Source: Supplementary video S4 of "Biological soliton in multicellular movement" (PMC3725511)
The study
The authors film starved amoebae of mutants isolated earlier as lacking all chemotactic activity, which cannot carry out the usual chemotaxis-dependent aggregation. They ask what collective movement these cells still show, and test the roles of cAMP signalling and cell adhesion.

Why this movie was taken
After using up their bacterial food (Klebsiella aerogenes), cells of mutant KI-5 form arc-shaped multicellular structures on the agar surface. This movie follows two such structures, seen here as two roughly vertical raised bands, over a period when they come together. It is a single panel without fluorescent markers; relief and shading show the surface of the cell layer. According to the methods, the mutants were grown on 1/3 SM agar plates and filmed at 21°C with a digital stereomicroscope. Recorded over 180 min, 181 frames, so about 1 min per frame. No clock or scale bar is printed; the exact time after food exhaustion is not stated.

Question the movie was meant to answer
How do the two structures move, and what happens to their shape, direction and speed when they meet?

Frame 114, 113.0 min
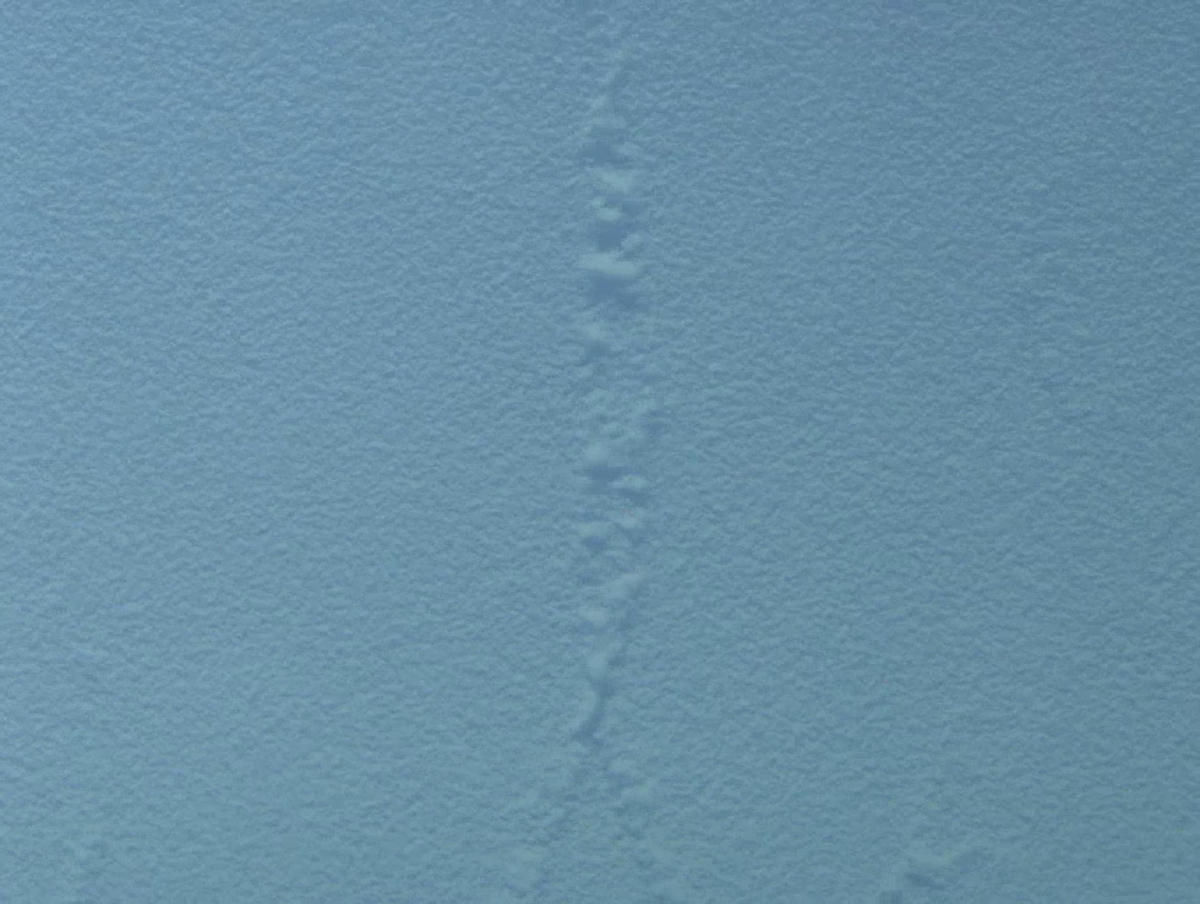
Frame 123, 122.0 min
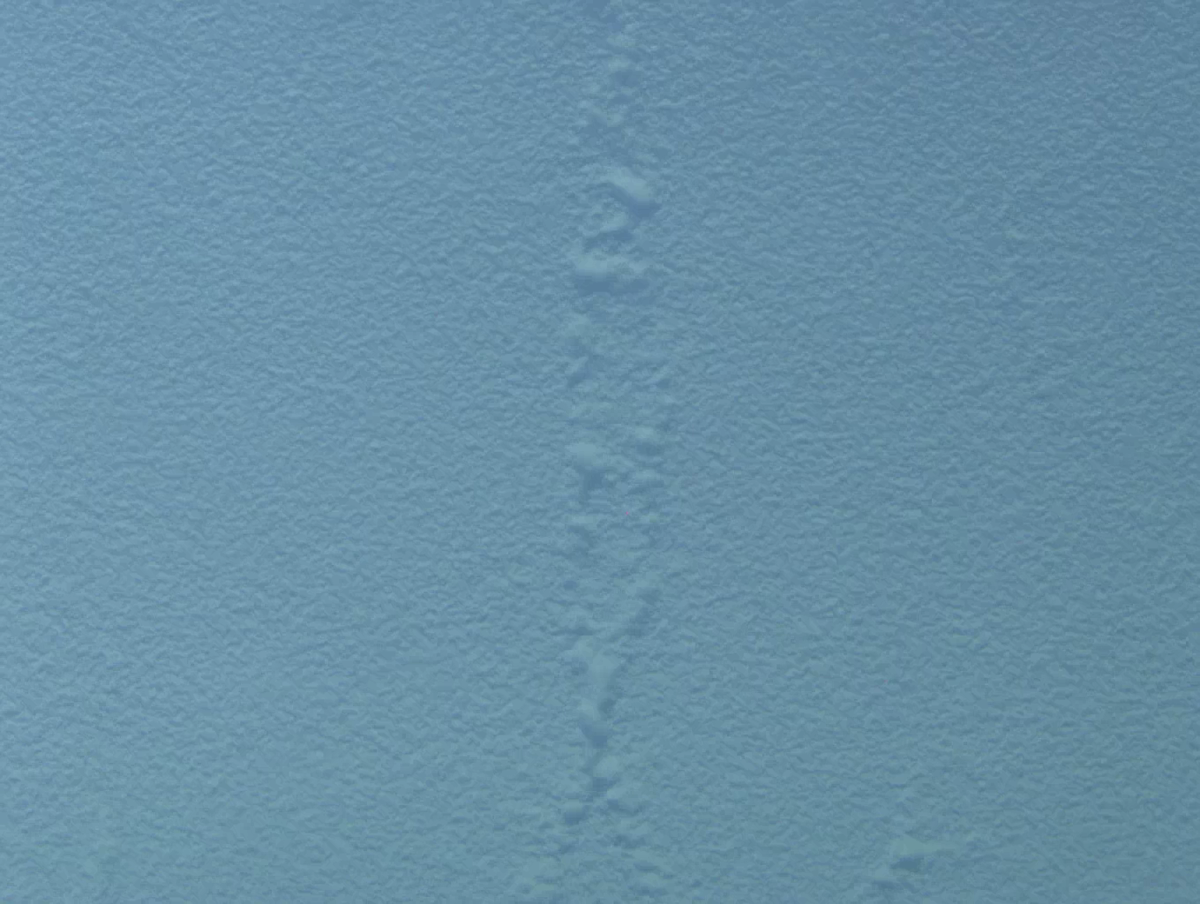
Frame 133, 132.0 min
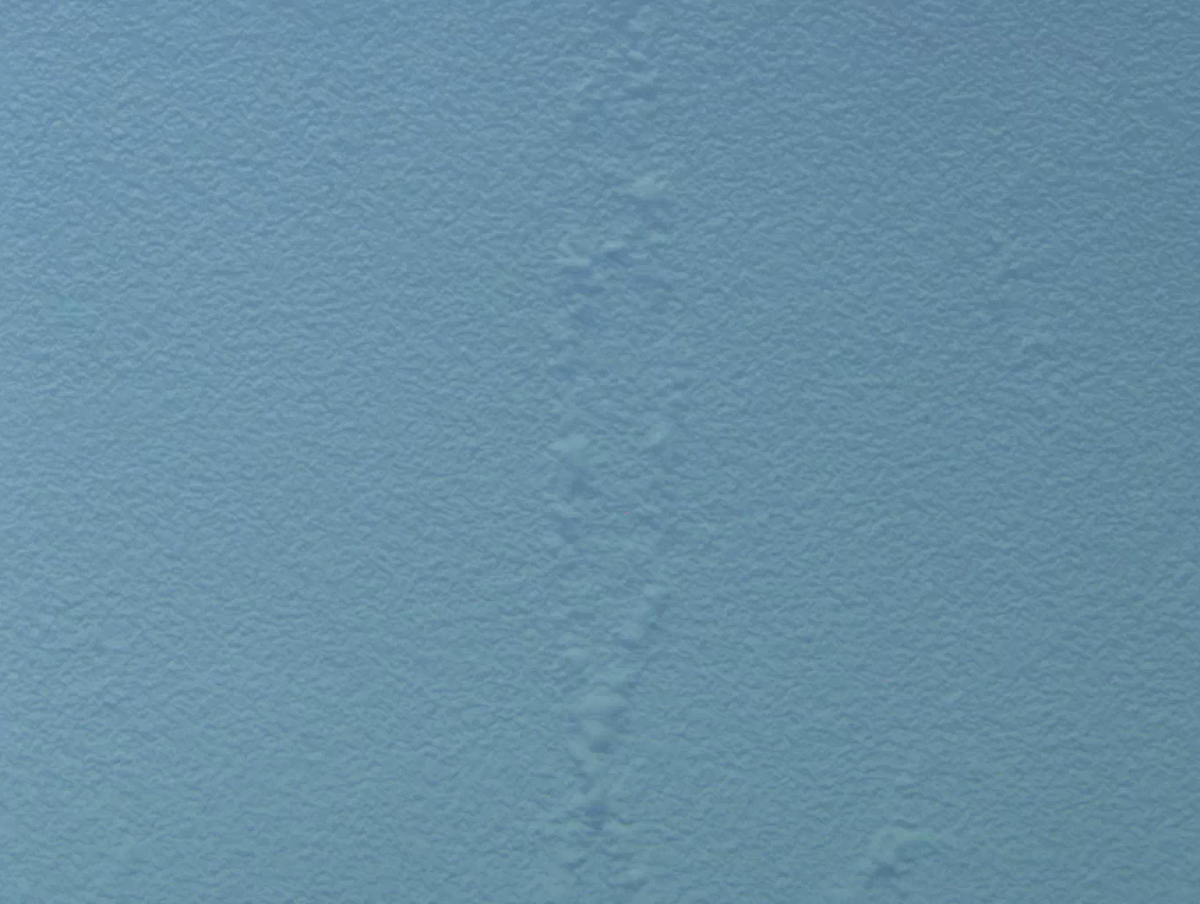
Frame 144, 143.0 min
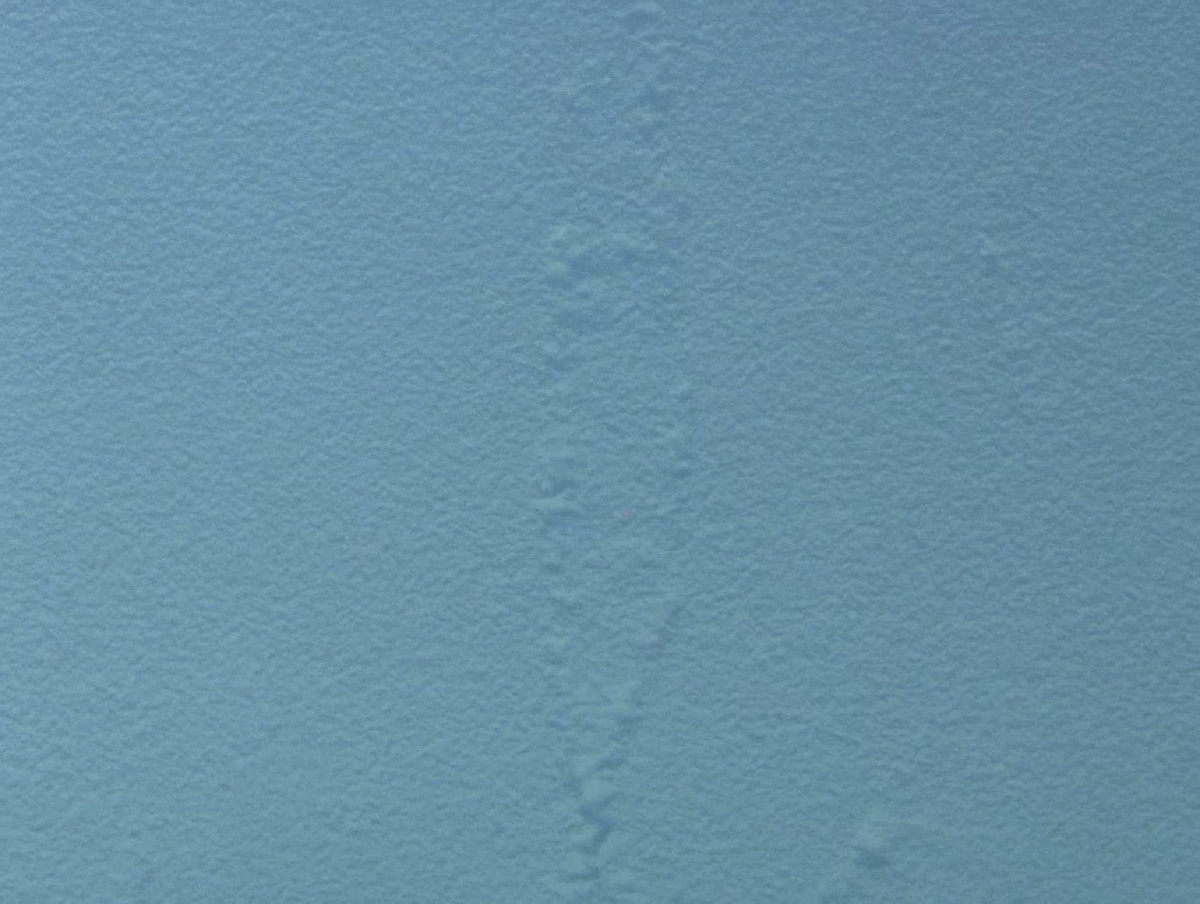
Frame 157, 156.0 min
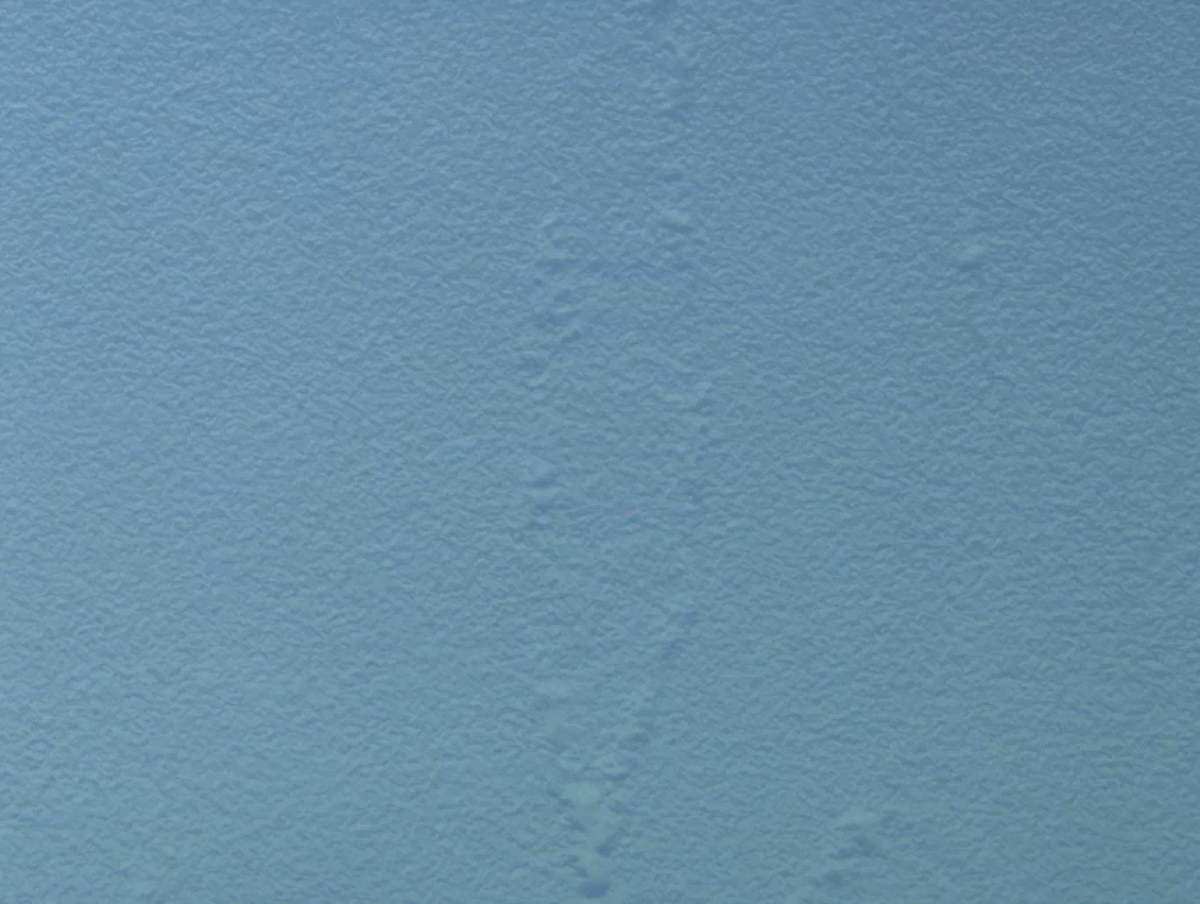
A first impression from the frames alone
A bridge stretches several-fold between the separating rows without visibly holding them back. Seen: clusters lying across the line open into a loop, then an arched ridge, then by about 154 min a thin, nearly straight line spanning both rows, before flattening. It lasts for roughly 35-40 min while the rows move well apart. Neither row is clearly indented toward the other where the bridge attaches. Inference: an elastic, load-bearing adhesive link should drag the rows inward locally. A bridge that lengthens without that effect behaves more like a stream of cells fed from both ends, or a file of followers trailing from each row, or a line of cells left in the wake. This refines the notes' idea that adhesion delays separation there.

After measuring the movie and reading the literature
A short-lived ridge between two parting cell bands
In one filmed collision between two bands of crawling slime-mould cells, a ridge spanned the gap for about 40 minutes while the bands moved apart; whether it held them back slightly is not settled, and it is probably cells from a merged clump streaming off in two directions.

The first reader saw a bridge between two parting bands of non-chemotactic Dictyostelium cells, stretching several-fold without holding them back, and read it as a stream or trail and not an elastic link. Two parts of that did not survive. The bridge is not shown to be one stretching object, and the absence of drag is unsettled. Everything rests on 1 ridge in 1 collision.

A transverse ridge is clearly present. It stands far above empty-area controls at frames 112-128 and again at 152-156. Between these, at 132-144, it is no stronger than other residue along the midline. The thick bar lengthens only from 53 to 74 px before it is detected as pieces; an oblique chain, an arch and a faint line follow.

Drag was tested by fitting both rows in bands along the line. While the rows parted, the gap at the bridge widened by 60 px, against 56-78 px in the seven bands below. That argues against a strong tether. But the late gap at the bridge is smaller than in 7 of 7 bands below, parting appears later, and the late separation speed is the highest of 12 bands, as a release could give. These results are noisy and the bridge can bias its own fit. Above the bridge the left row is too faint for comparison. A small or early hold-up is therefore open.

A second collision, S12/S13, gives a clue to cell behaviour. Its merged band also opens into transverse ridges. In a strip containing one ridge, 8 tracked cells moved left and 14 right, 5 of these 22 nearly still. Strips above and below diverge as well, and the upper one also holds ridges, so divergence is a property of the merged band and not proof of what the ridge is. The best reading, at about 60%, is a merged cluster dividing into two streams, its remainder briefly spanning the gap. Cell movement in the S4 ridge, and any force it carries, are untested. The ridge stays put along the line, so a travelling band is unlikely.

The source paper already reports clusters that merge and separate in two directions, and cells left behind; Figure 1c shows this event without comment on the ridge. Later papers on these cells describe turnover, tail-following and cluster fission. What remains is a minor descriptive detail. The idea that ridges mark borders between patches leaving in opposite directions has a bridge at only 1 of about 3 such borders.

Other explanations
1. Weak or yielding adhesive link that delays the rows a little, mainly early: about 20%. For: the gap is narrower than in 7 of 7 bands below, parting looks later, late speed is highest of 12 bands. Against: the gap widens nearly as fast (+60 against +56 to +78); the bridge may bias its own fit.
2. Strong elastic tether: about 3%. Against: the rows part at near-normal rate while the ridge is present.
3. A separate band travelling along the line: about 5%. Against: the ridge stays within y about 235-290 for 40 min, whereas bands move about 1.7 px/min, about 70 px. The best line does shift by some 35 px.
4. Stationary spread residue of piled cells: about 10%. For: it hardly moves and flattens; 5 of 22 S13 tracks were nearly still.
5. Chance alignment of fading fragments for the late thin line: about 2% for the whole ridge, more for the line alone, since other midline residue is comparable in several frames.

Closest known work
Nearest: PMC3725511 (source, opened): same event, merged clusters dividing two ways, cells left behind. Left as new: only the description of a transverse ridge in this collision and an inconclusive drag measurement. PMC7213982 (opened, keyword passages): same KI cells; bands appear to pass through each other, cells turn over, tail-following drives bands; no bridge in the passages read. PMC13710842 (opened, keyword passages): KI clusters fuse and split and align on contact; no bridge in the passages read.

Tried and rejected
Per-frame argmax fronts: contaminated by the bridge. Outermost-threshold edges: too noisy. Extrapolated parting times: scatter 52-127 min, so late parting at the bridge is suggested but unproven. Correlation of mean track position with velocity in S13 (0.90): partly circular, replaced by start position (0.73). S2 and S3: resolution and time step too coarse. Not run: drag at the S13 ridge, ridge-free S13 control, frame-by-frame jump test at disappearance (fronts too faint in S4). My first draft said no local drag was resolved; the smaller gap and the highest late speed do not allow that.

